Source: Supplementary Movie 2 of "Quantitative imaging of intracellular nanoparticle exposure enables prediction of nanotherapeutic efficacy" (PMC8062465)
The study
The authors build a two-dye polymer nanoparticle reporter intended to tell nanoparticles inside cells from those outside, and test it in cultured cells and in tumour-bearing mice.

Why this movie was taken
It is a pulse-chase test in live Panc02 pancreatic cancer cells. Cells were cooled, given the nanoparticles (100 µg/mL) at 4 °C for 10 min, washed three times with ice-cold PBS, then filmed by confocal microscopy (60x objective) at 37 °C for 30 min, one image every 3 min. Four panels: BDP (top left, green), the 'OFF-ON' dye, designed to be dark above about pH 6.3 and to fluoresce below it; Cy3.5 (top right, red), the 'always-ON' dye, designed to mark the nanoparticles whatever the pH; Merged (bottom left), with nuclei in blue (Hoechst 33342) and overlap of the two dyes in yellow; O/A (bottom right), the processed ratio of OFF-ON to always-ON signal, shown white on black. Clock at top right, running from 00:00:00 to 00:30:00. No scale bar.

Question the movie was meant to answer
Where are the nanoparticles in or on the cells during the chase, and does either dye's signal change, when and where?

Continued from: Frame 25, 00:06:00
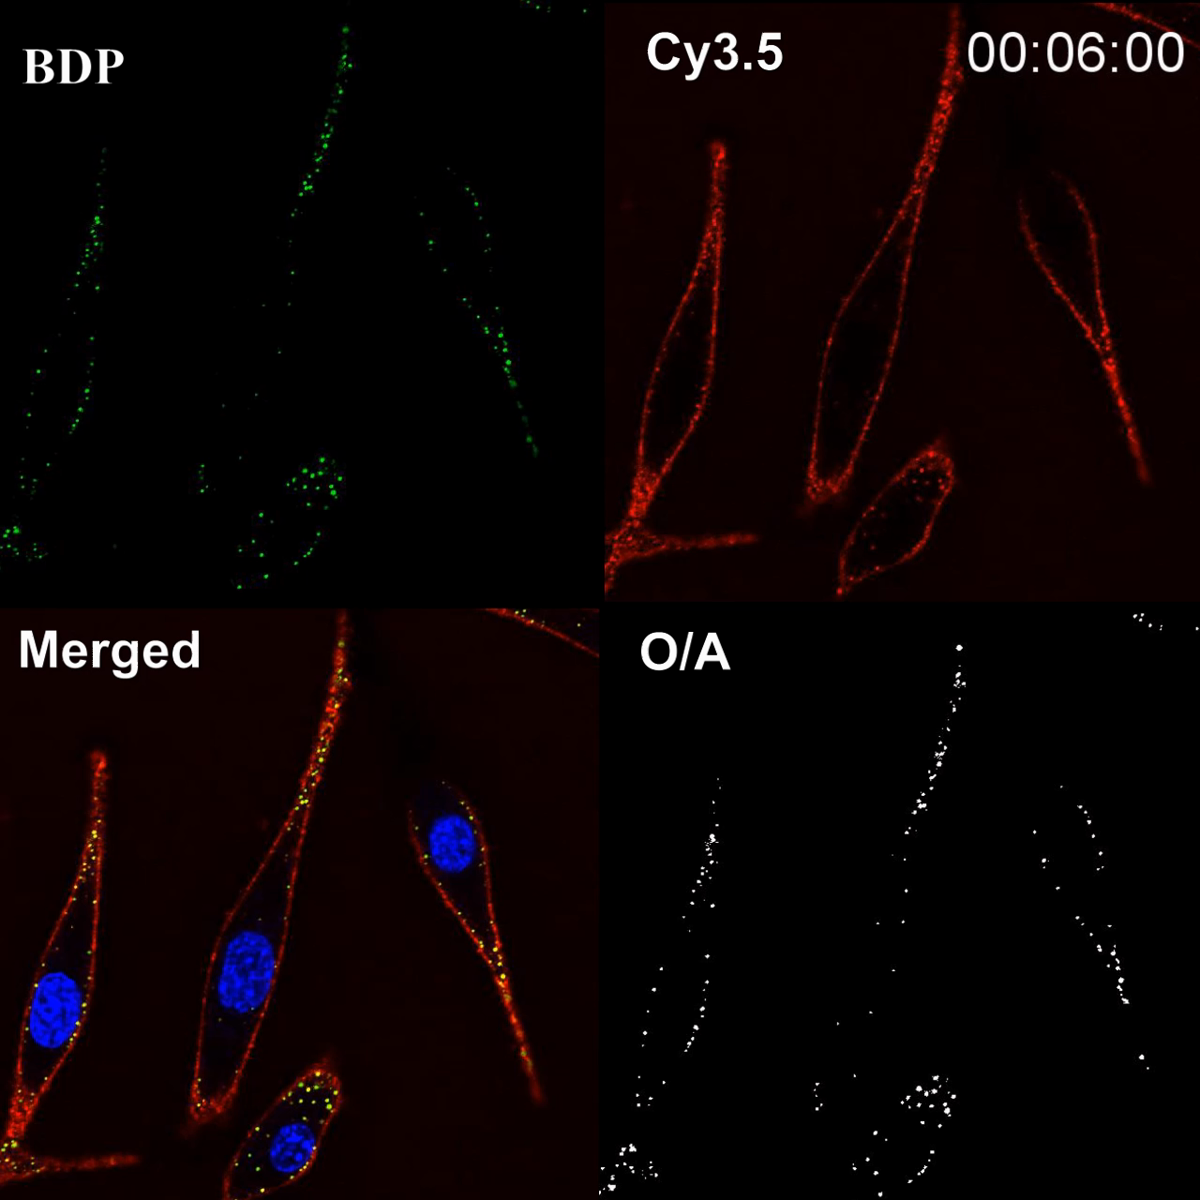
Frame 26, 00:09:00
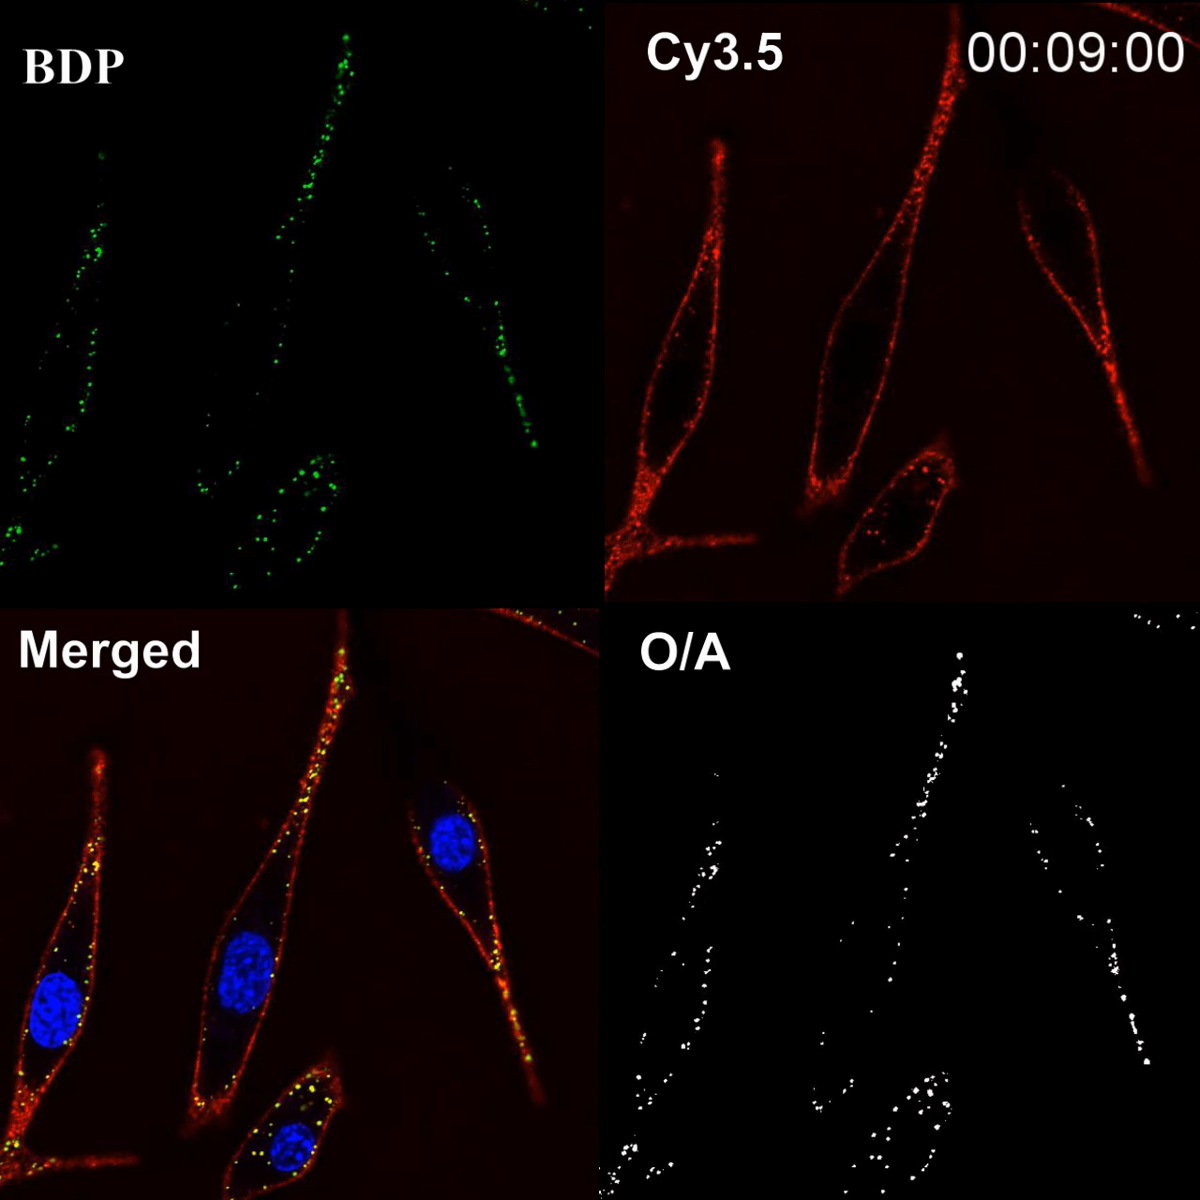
Particles in places that lagged are now reaching acidic compartments. The outer process of the cell with the single tapered tail, which at 6 minutes had only weak BDP near its tip, now carries a chain of bright BDP puncta matched in O/A. This supports the idea that dim tips acidify later, probably in vesicles formed locally, although outward transport could also supply them. The delay is not uniform: the Cy3.5-loaded horizontal process is still mostly BDP-dark beyond its base.

The largest cell is beginning to catch up, with more puncta along one flank beside the nucleus and at its blunt end. They remain near the rim and its interior has few Cy3.5 spots, so little cargo has yet moved inward. The smallest cell, which led at first, has about as many acidic endosomes as at 6 minutes and they have not grown, although they have shifted position. Its endosomes keep moving, or enter and leave the optical section, without visibly gaining cargo in this interval. Every rim remains Cy3.5-positive, so uptake of the surface load is far from complete.

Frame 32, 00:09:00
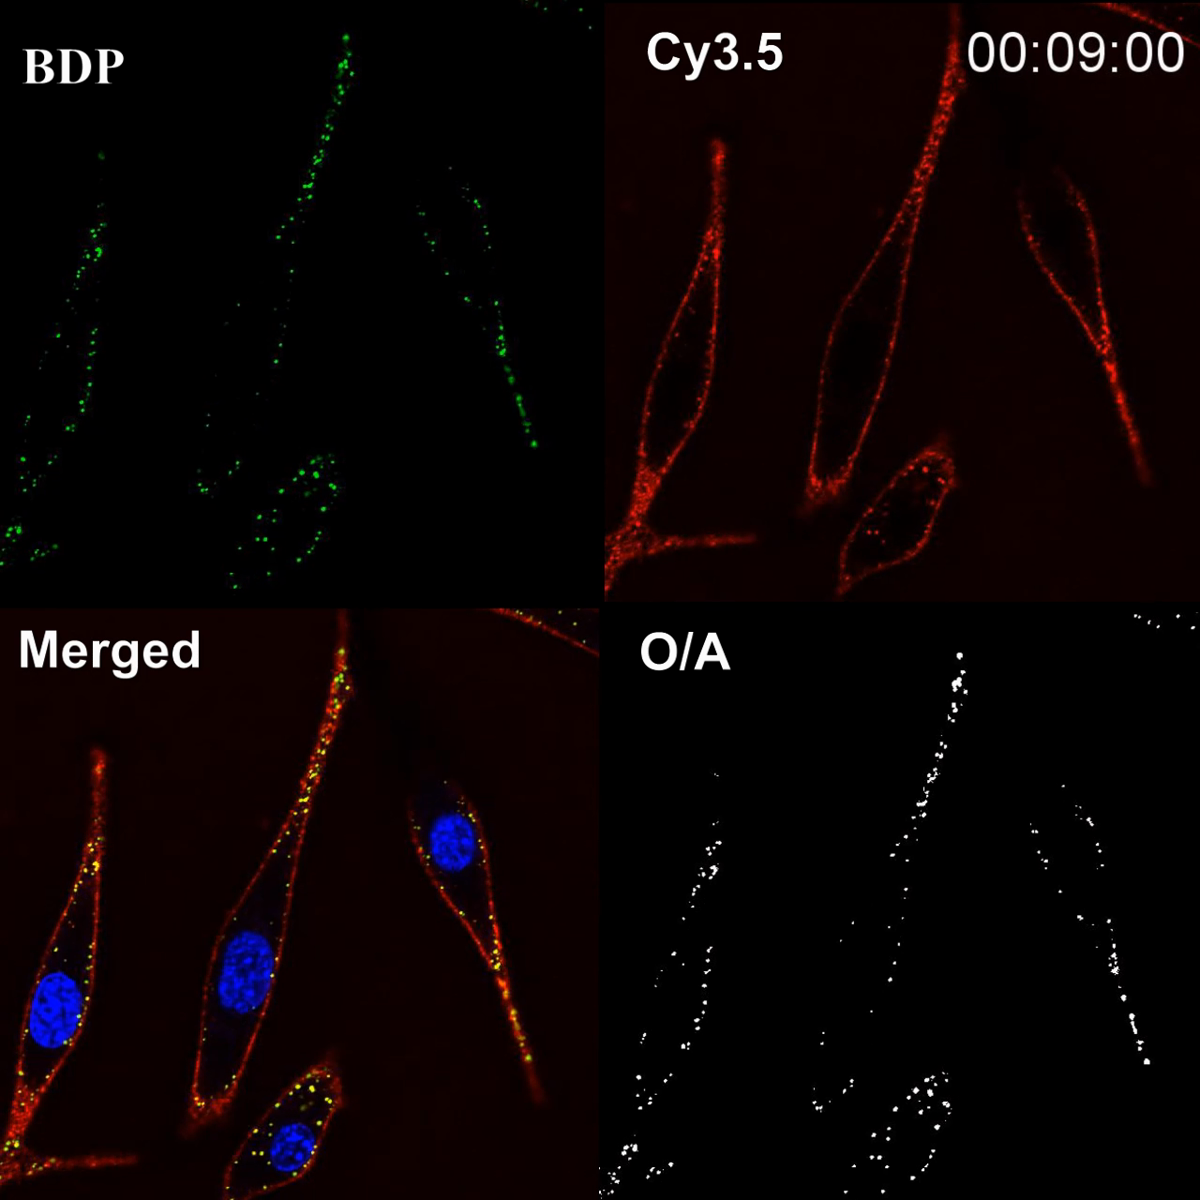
The cells have not advanced in biological time: the clock still reads 00:09:00 and this is the same exposure, so the unchanged puncta do not mean that endosomes have stopped moving or acidifying.

This time point does limit what can be said about how acidic the compartments are. The smallest cell's brightest BDP puncta lie where its interior Cy3.5 spots are also large and bright, so those endosomes probably hold more particles and need not be more acidic than dimmer ones. O/A should correct for cargo, but here its spots look almost uniformly white whether the matching BDP is strong or weak. The ratio panel therefore shows where particles have probably entered compartments below about pH 6.3, but cannot separate early endosomes from late endosomes or lysosomes. The inward position of some puncta in the smallest cell suggests progress along the pathway, but does not identify the compartment.

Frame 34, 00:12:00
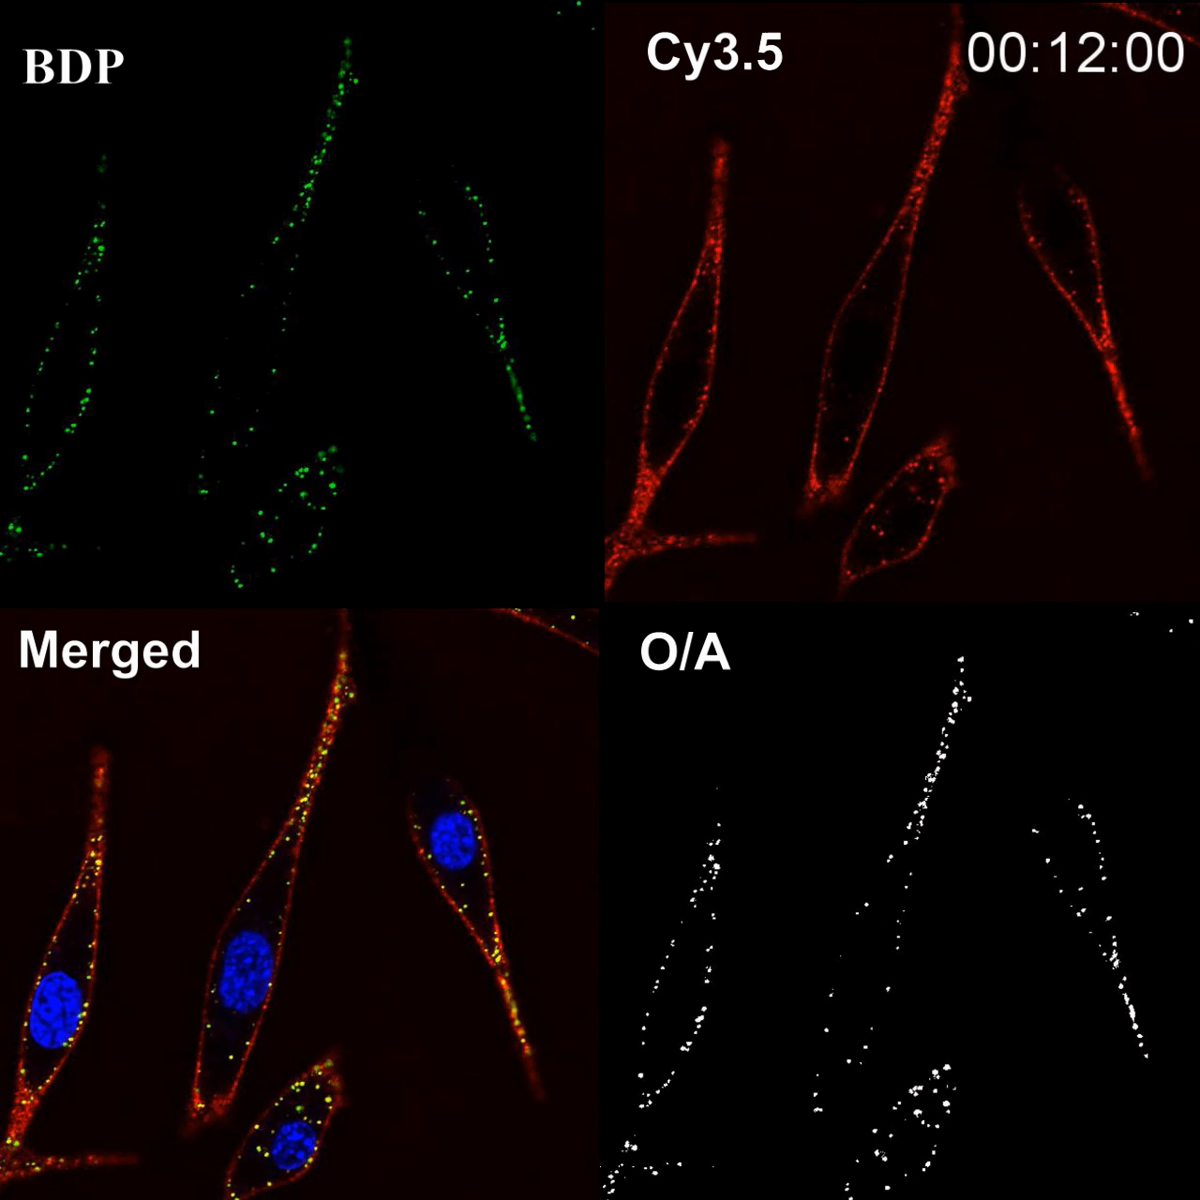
Cargo is now entering cell bodies that had lagged, and it is mostly acidic when seen there. In the largest cell, a few BDP puncta with matching O/A spots now lie inside the cytoplasm between the nucleus and the blunt end, where Cy3.5 also shows interior spots. The blunt end itself has fewer puncta than at 9 minutes, so endosomes may have moved inward from it, probably along microtubules, although vesicles entering or leaving the optical section could look the same.

The smallest cell's biggest endosomes have grown by nearly half in area and hold more Cy3.5, so they are gaining cargo, perhaps by fusion or clustering. The cell with the single tapered tail has puncta away from its rim, between nucleus and tail. In the cell with the horizontal process, puncta line both flanks beside the nucleus, still at the periphery, suggesting recent local uptake. That process has gained only a few weak spots beyond its base. Cy3.5 still outlines every cell, so much of the surface load remains.

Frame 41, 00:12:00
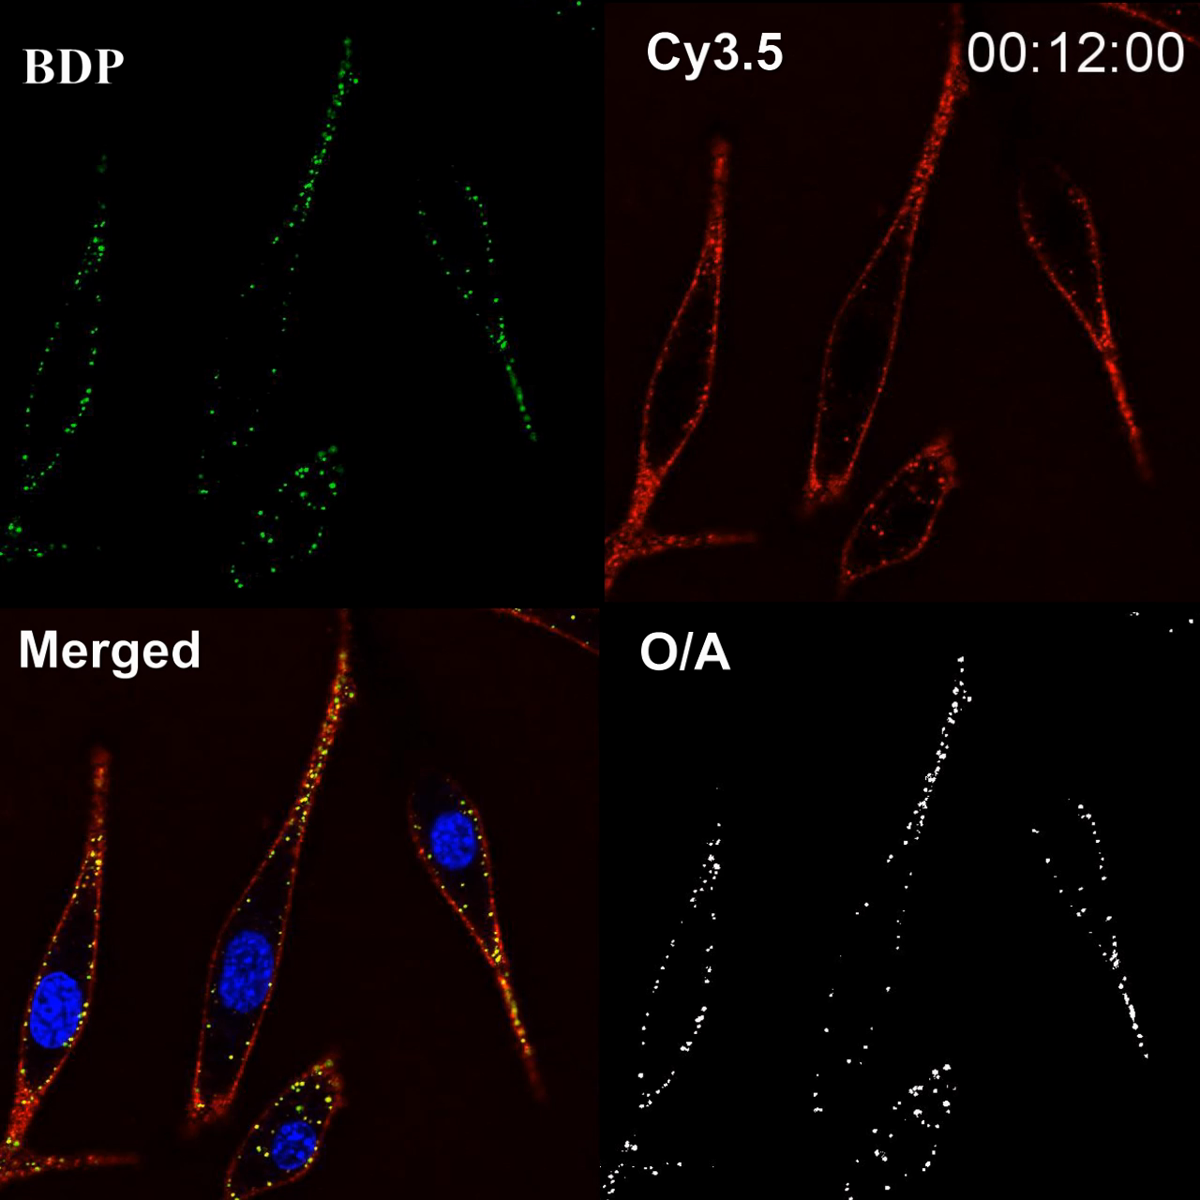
The cells have not advanced in biological time: the clock still reads 00:12:00 and this is the same exposure, so the unchanged puncta say nothing about whether endosomes are moving or acidifying.

This time point does suggest that internalised particles stay enclosed in vesicles. If many had escaped into the cytosol, which is near neutral pH in mammalian cells, Cy3.5 should spread through the cytoplasm while BDP stayed dark. Instead the cytoplasm and nuclei remain dark in Cy3.5 between discrete spots, even in the smallest cell, where uptake looks most advanced. A small escaped fraction could still be too dilute to see.

The acidic puncta in that cell are scattered through the cytoplasm rather than gathered into one cluster beside the nucleus, where late endosomes and lysosomes often collect in other cells. Much of its cargo may therefore still be in earlier or dispersed endosomes, though position alone cannot settle this.

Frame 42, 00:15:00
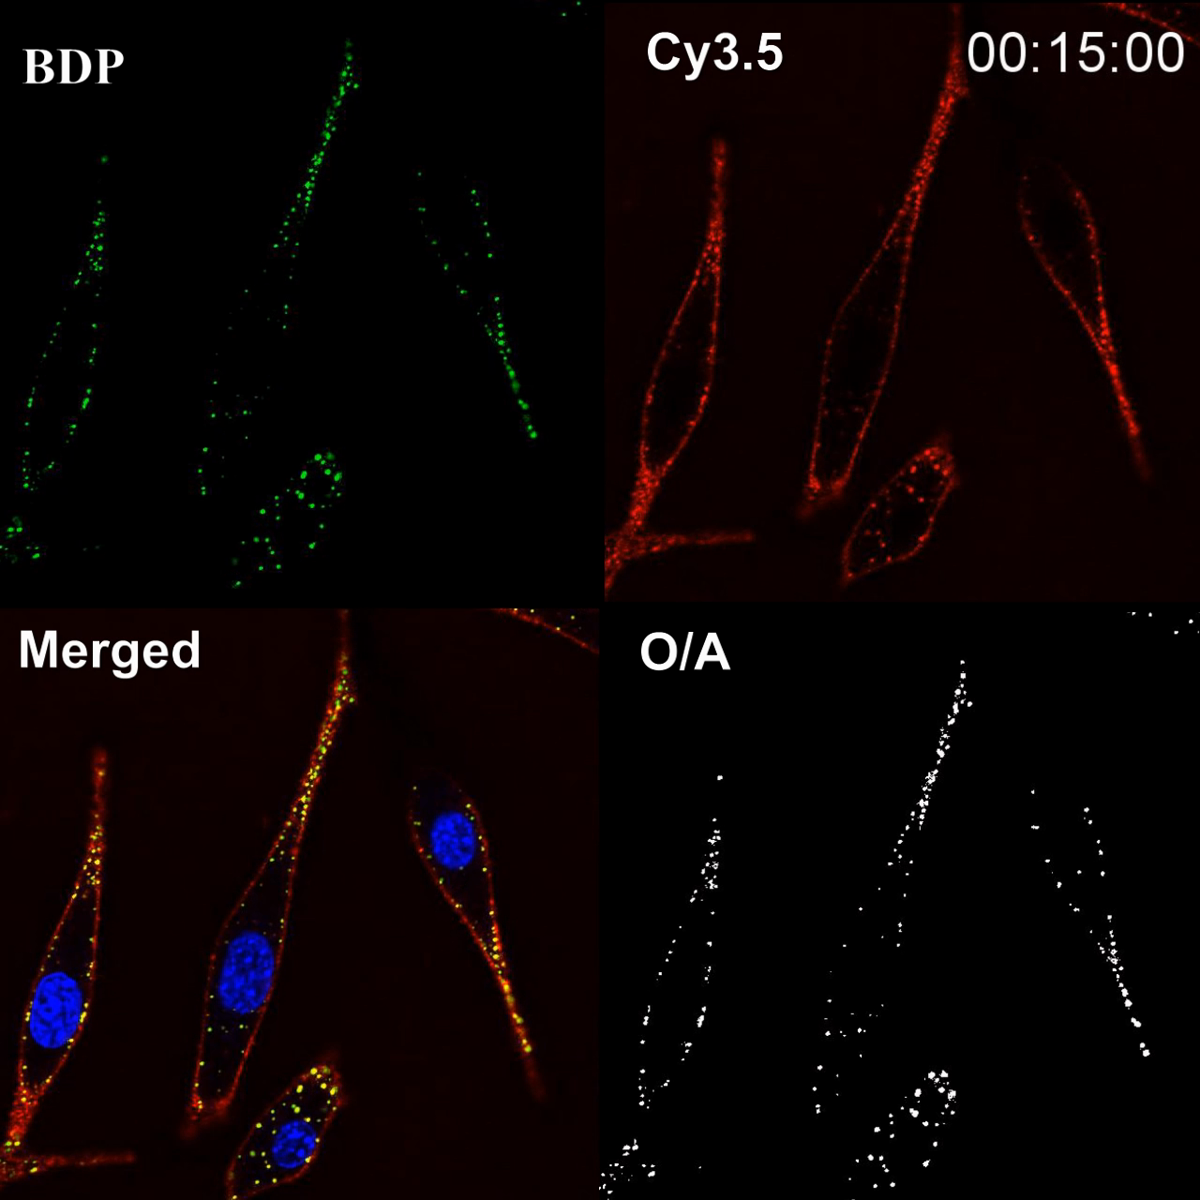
The largest cell is now delivering acidic cargo to the cytoplasm beside its nucleus. A loose band of small BDP and O/A spots has appeared on the nucleus's blunt-end side, where only a few lay at 12 minutes. Faint Cy3.5 spots there suggest that each vesicle carries few particles. Inward transport probably brought them, though their routes are unseen and a slight shift in focus could contribute.

The smallest cell is further along: its acidic endosomes look larger and brighter in both dyes, especially at the end away from the nucleus. Because Cy3.5 has grown too, cargo is probably being pooled by endosome fusion, rather than BDP simply brightening as pH falls. This pooling is not perinuclear, so inward movement and endosome growth need not go together.

In the cell with the single tail, BDP in the outer tail has strengthened, while the body holds about as many spots as before, now with fewer in the cytoplasm between nucleus and tail. Its uptake is advancing mainly in the tail during this interval. The horizontal process stays mostly BDP-dark beyond its base, and Cy3.5 rims persist.

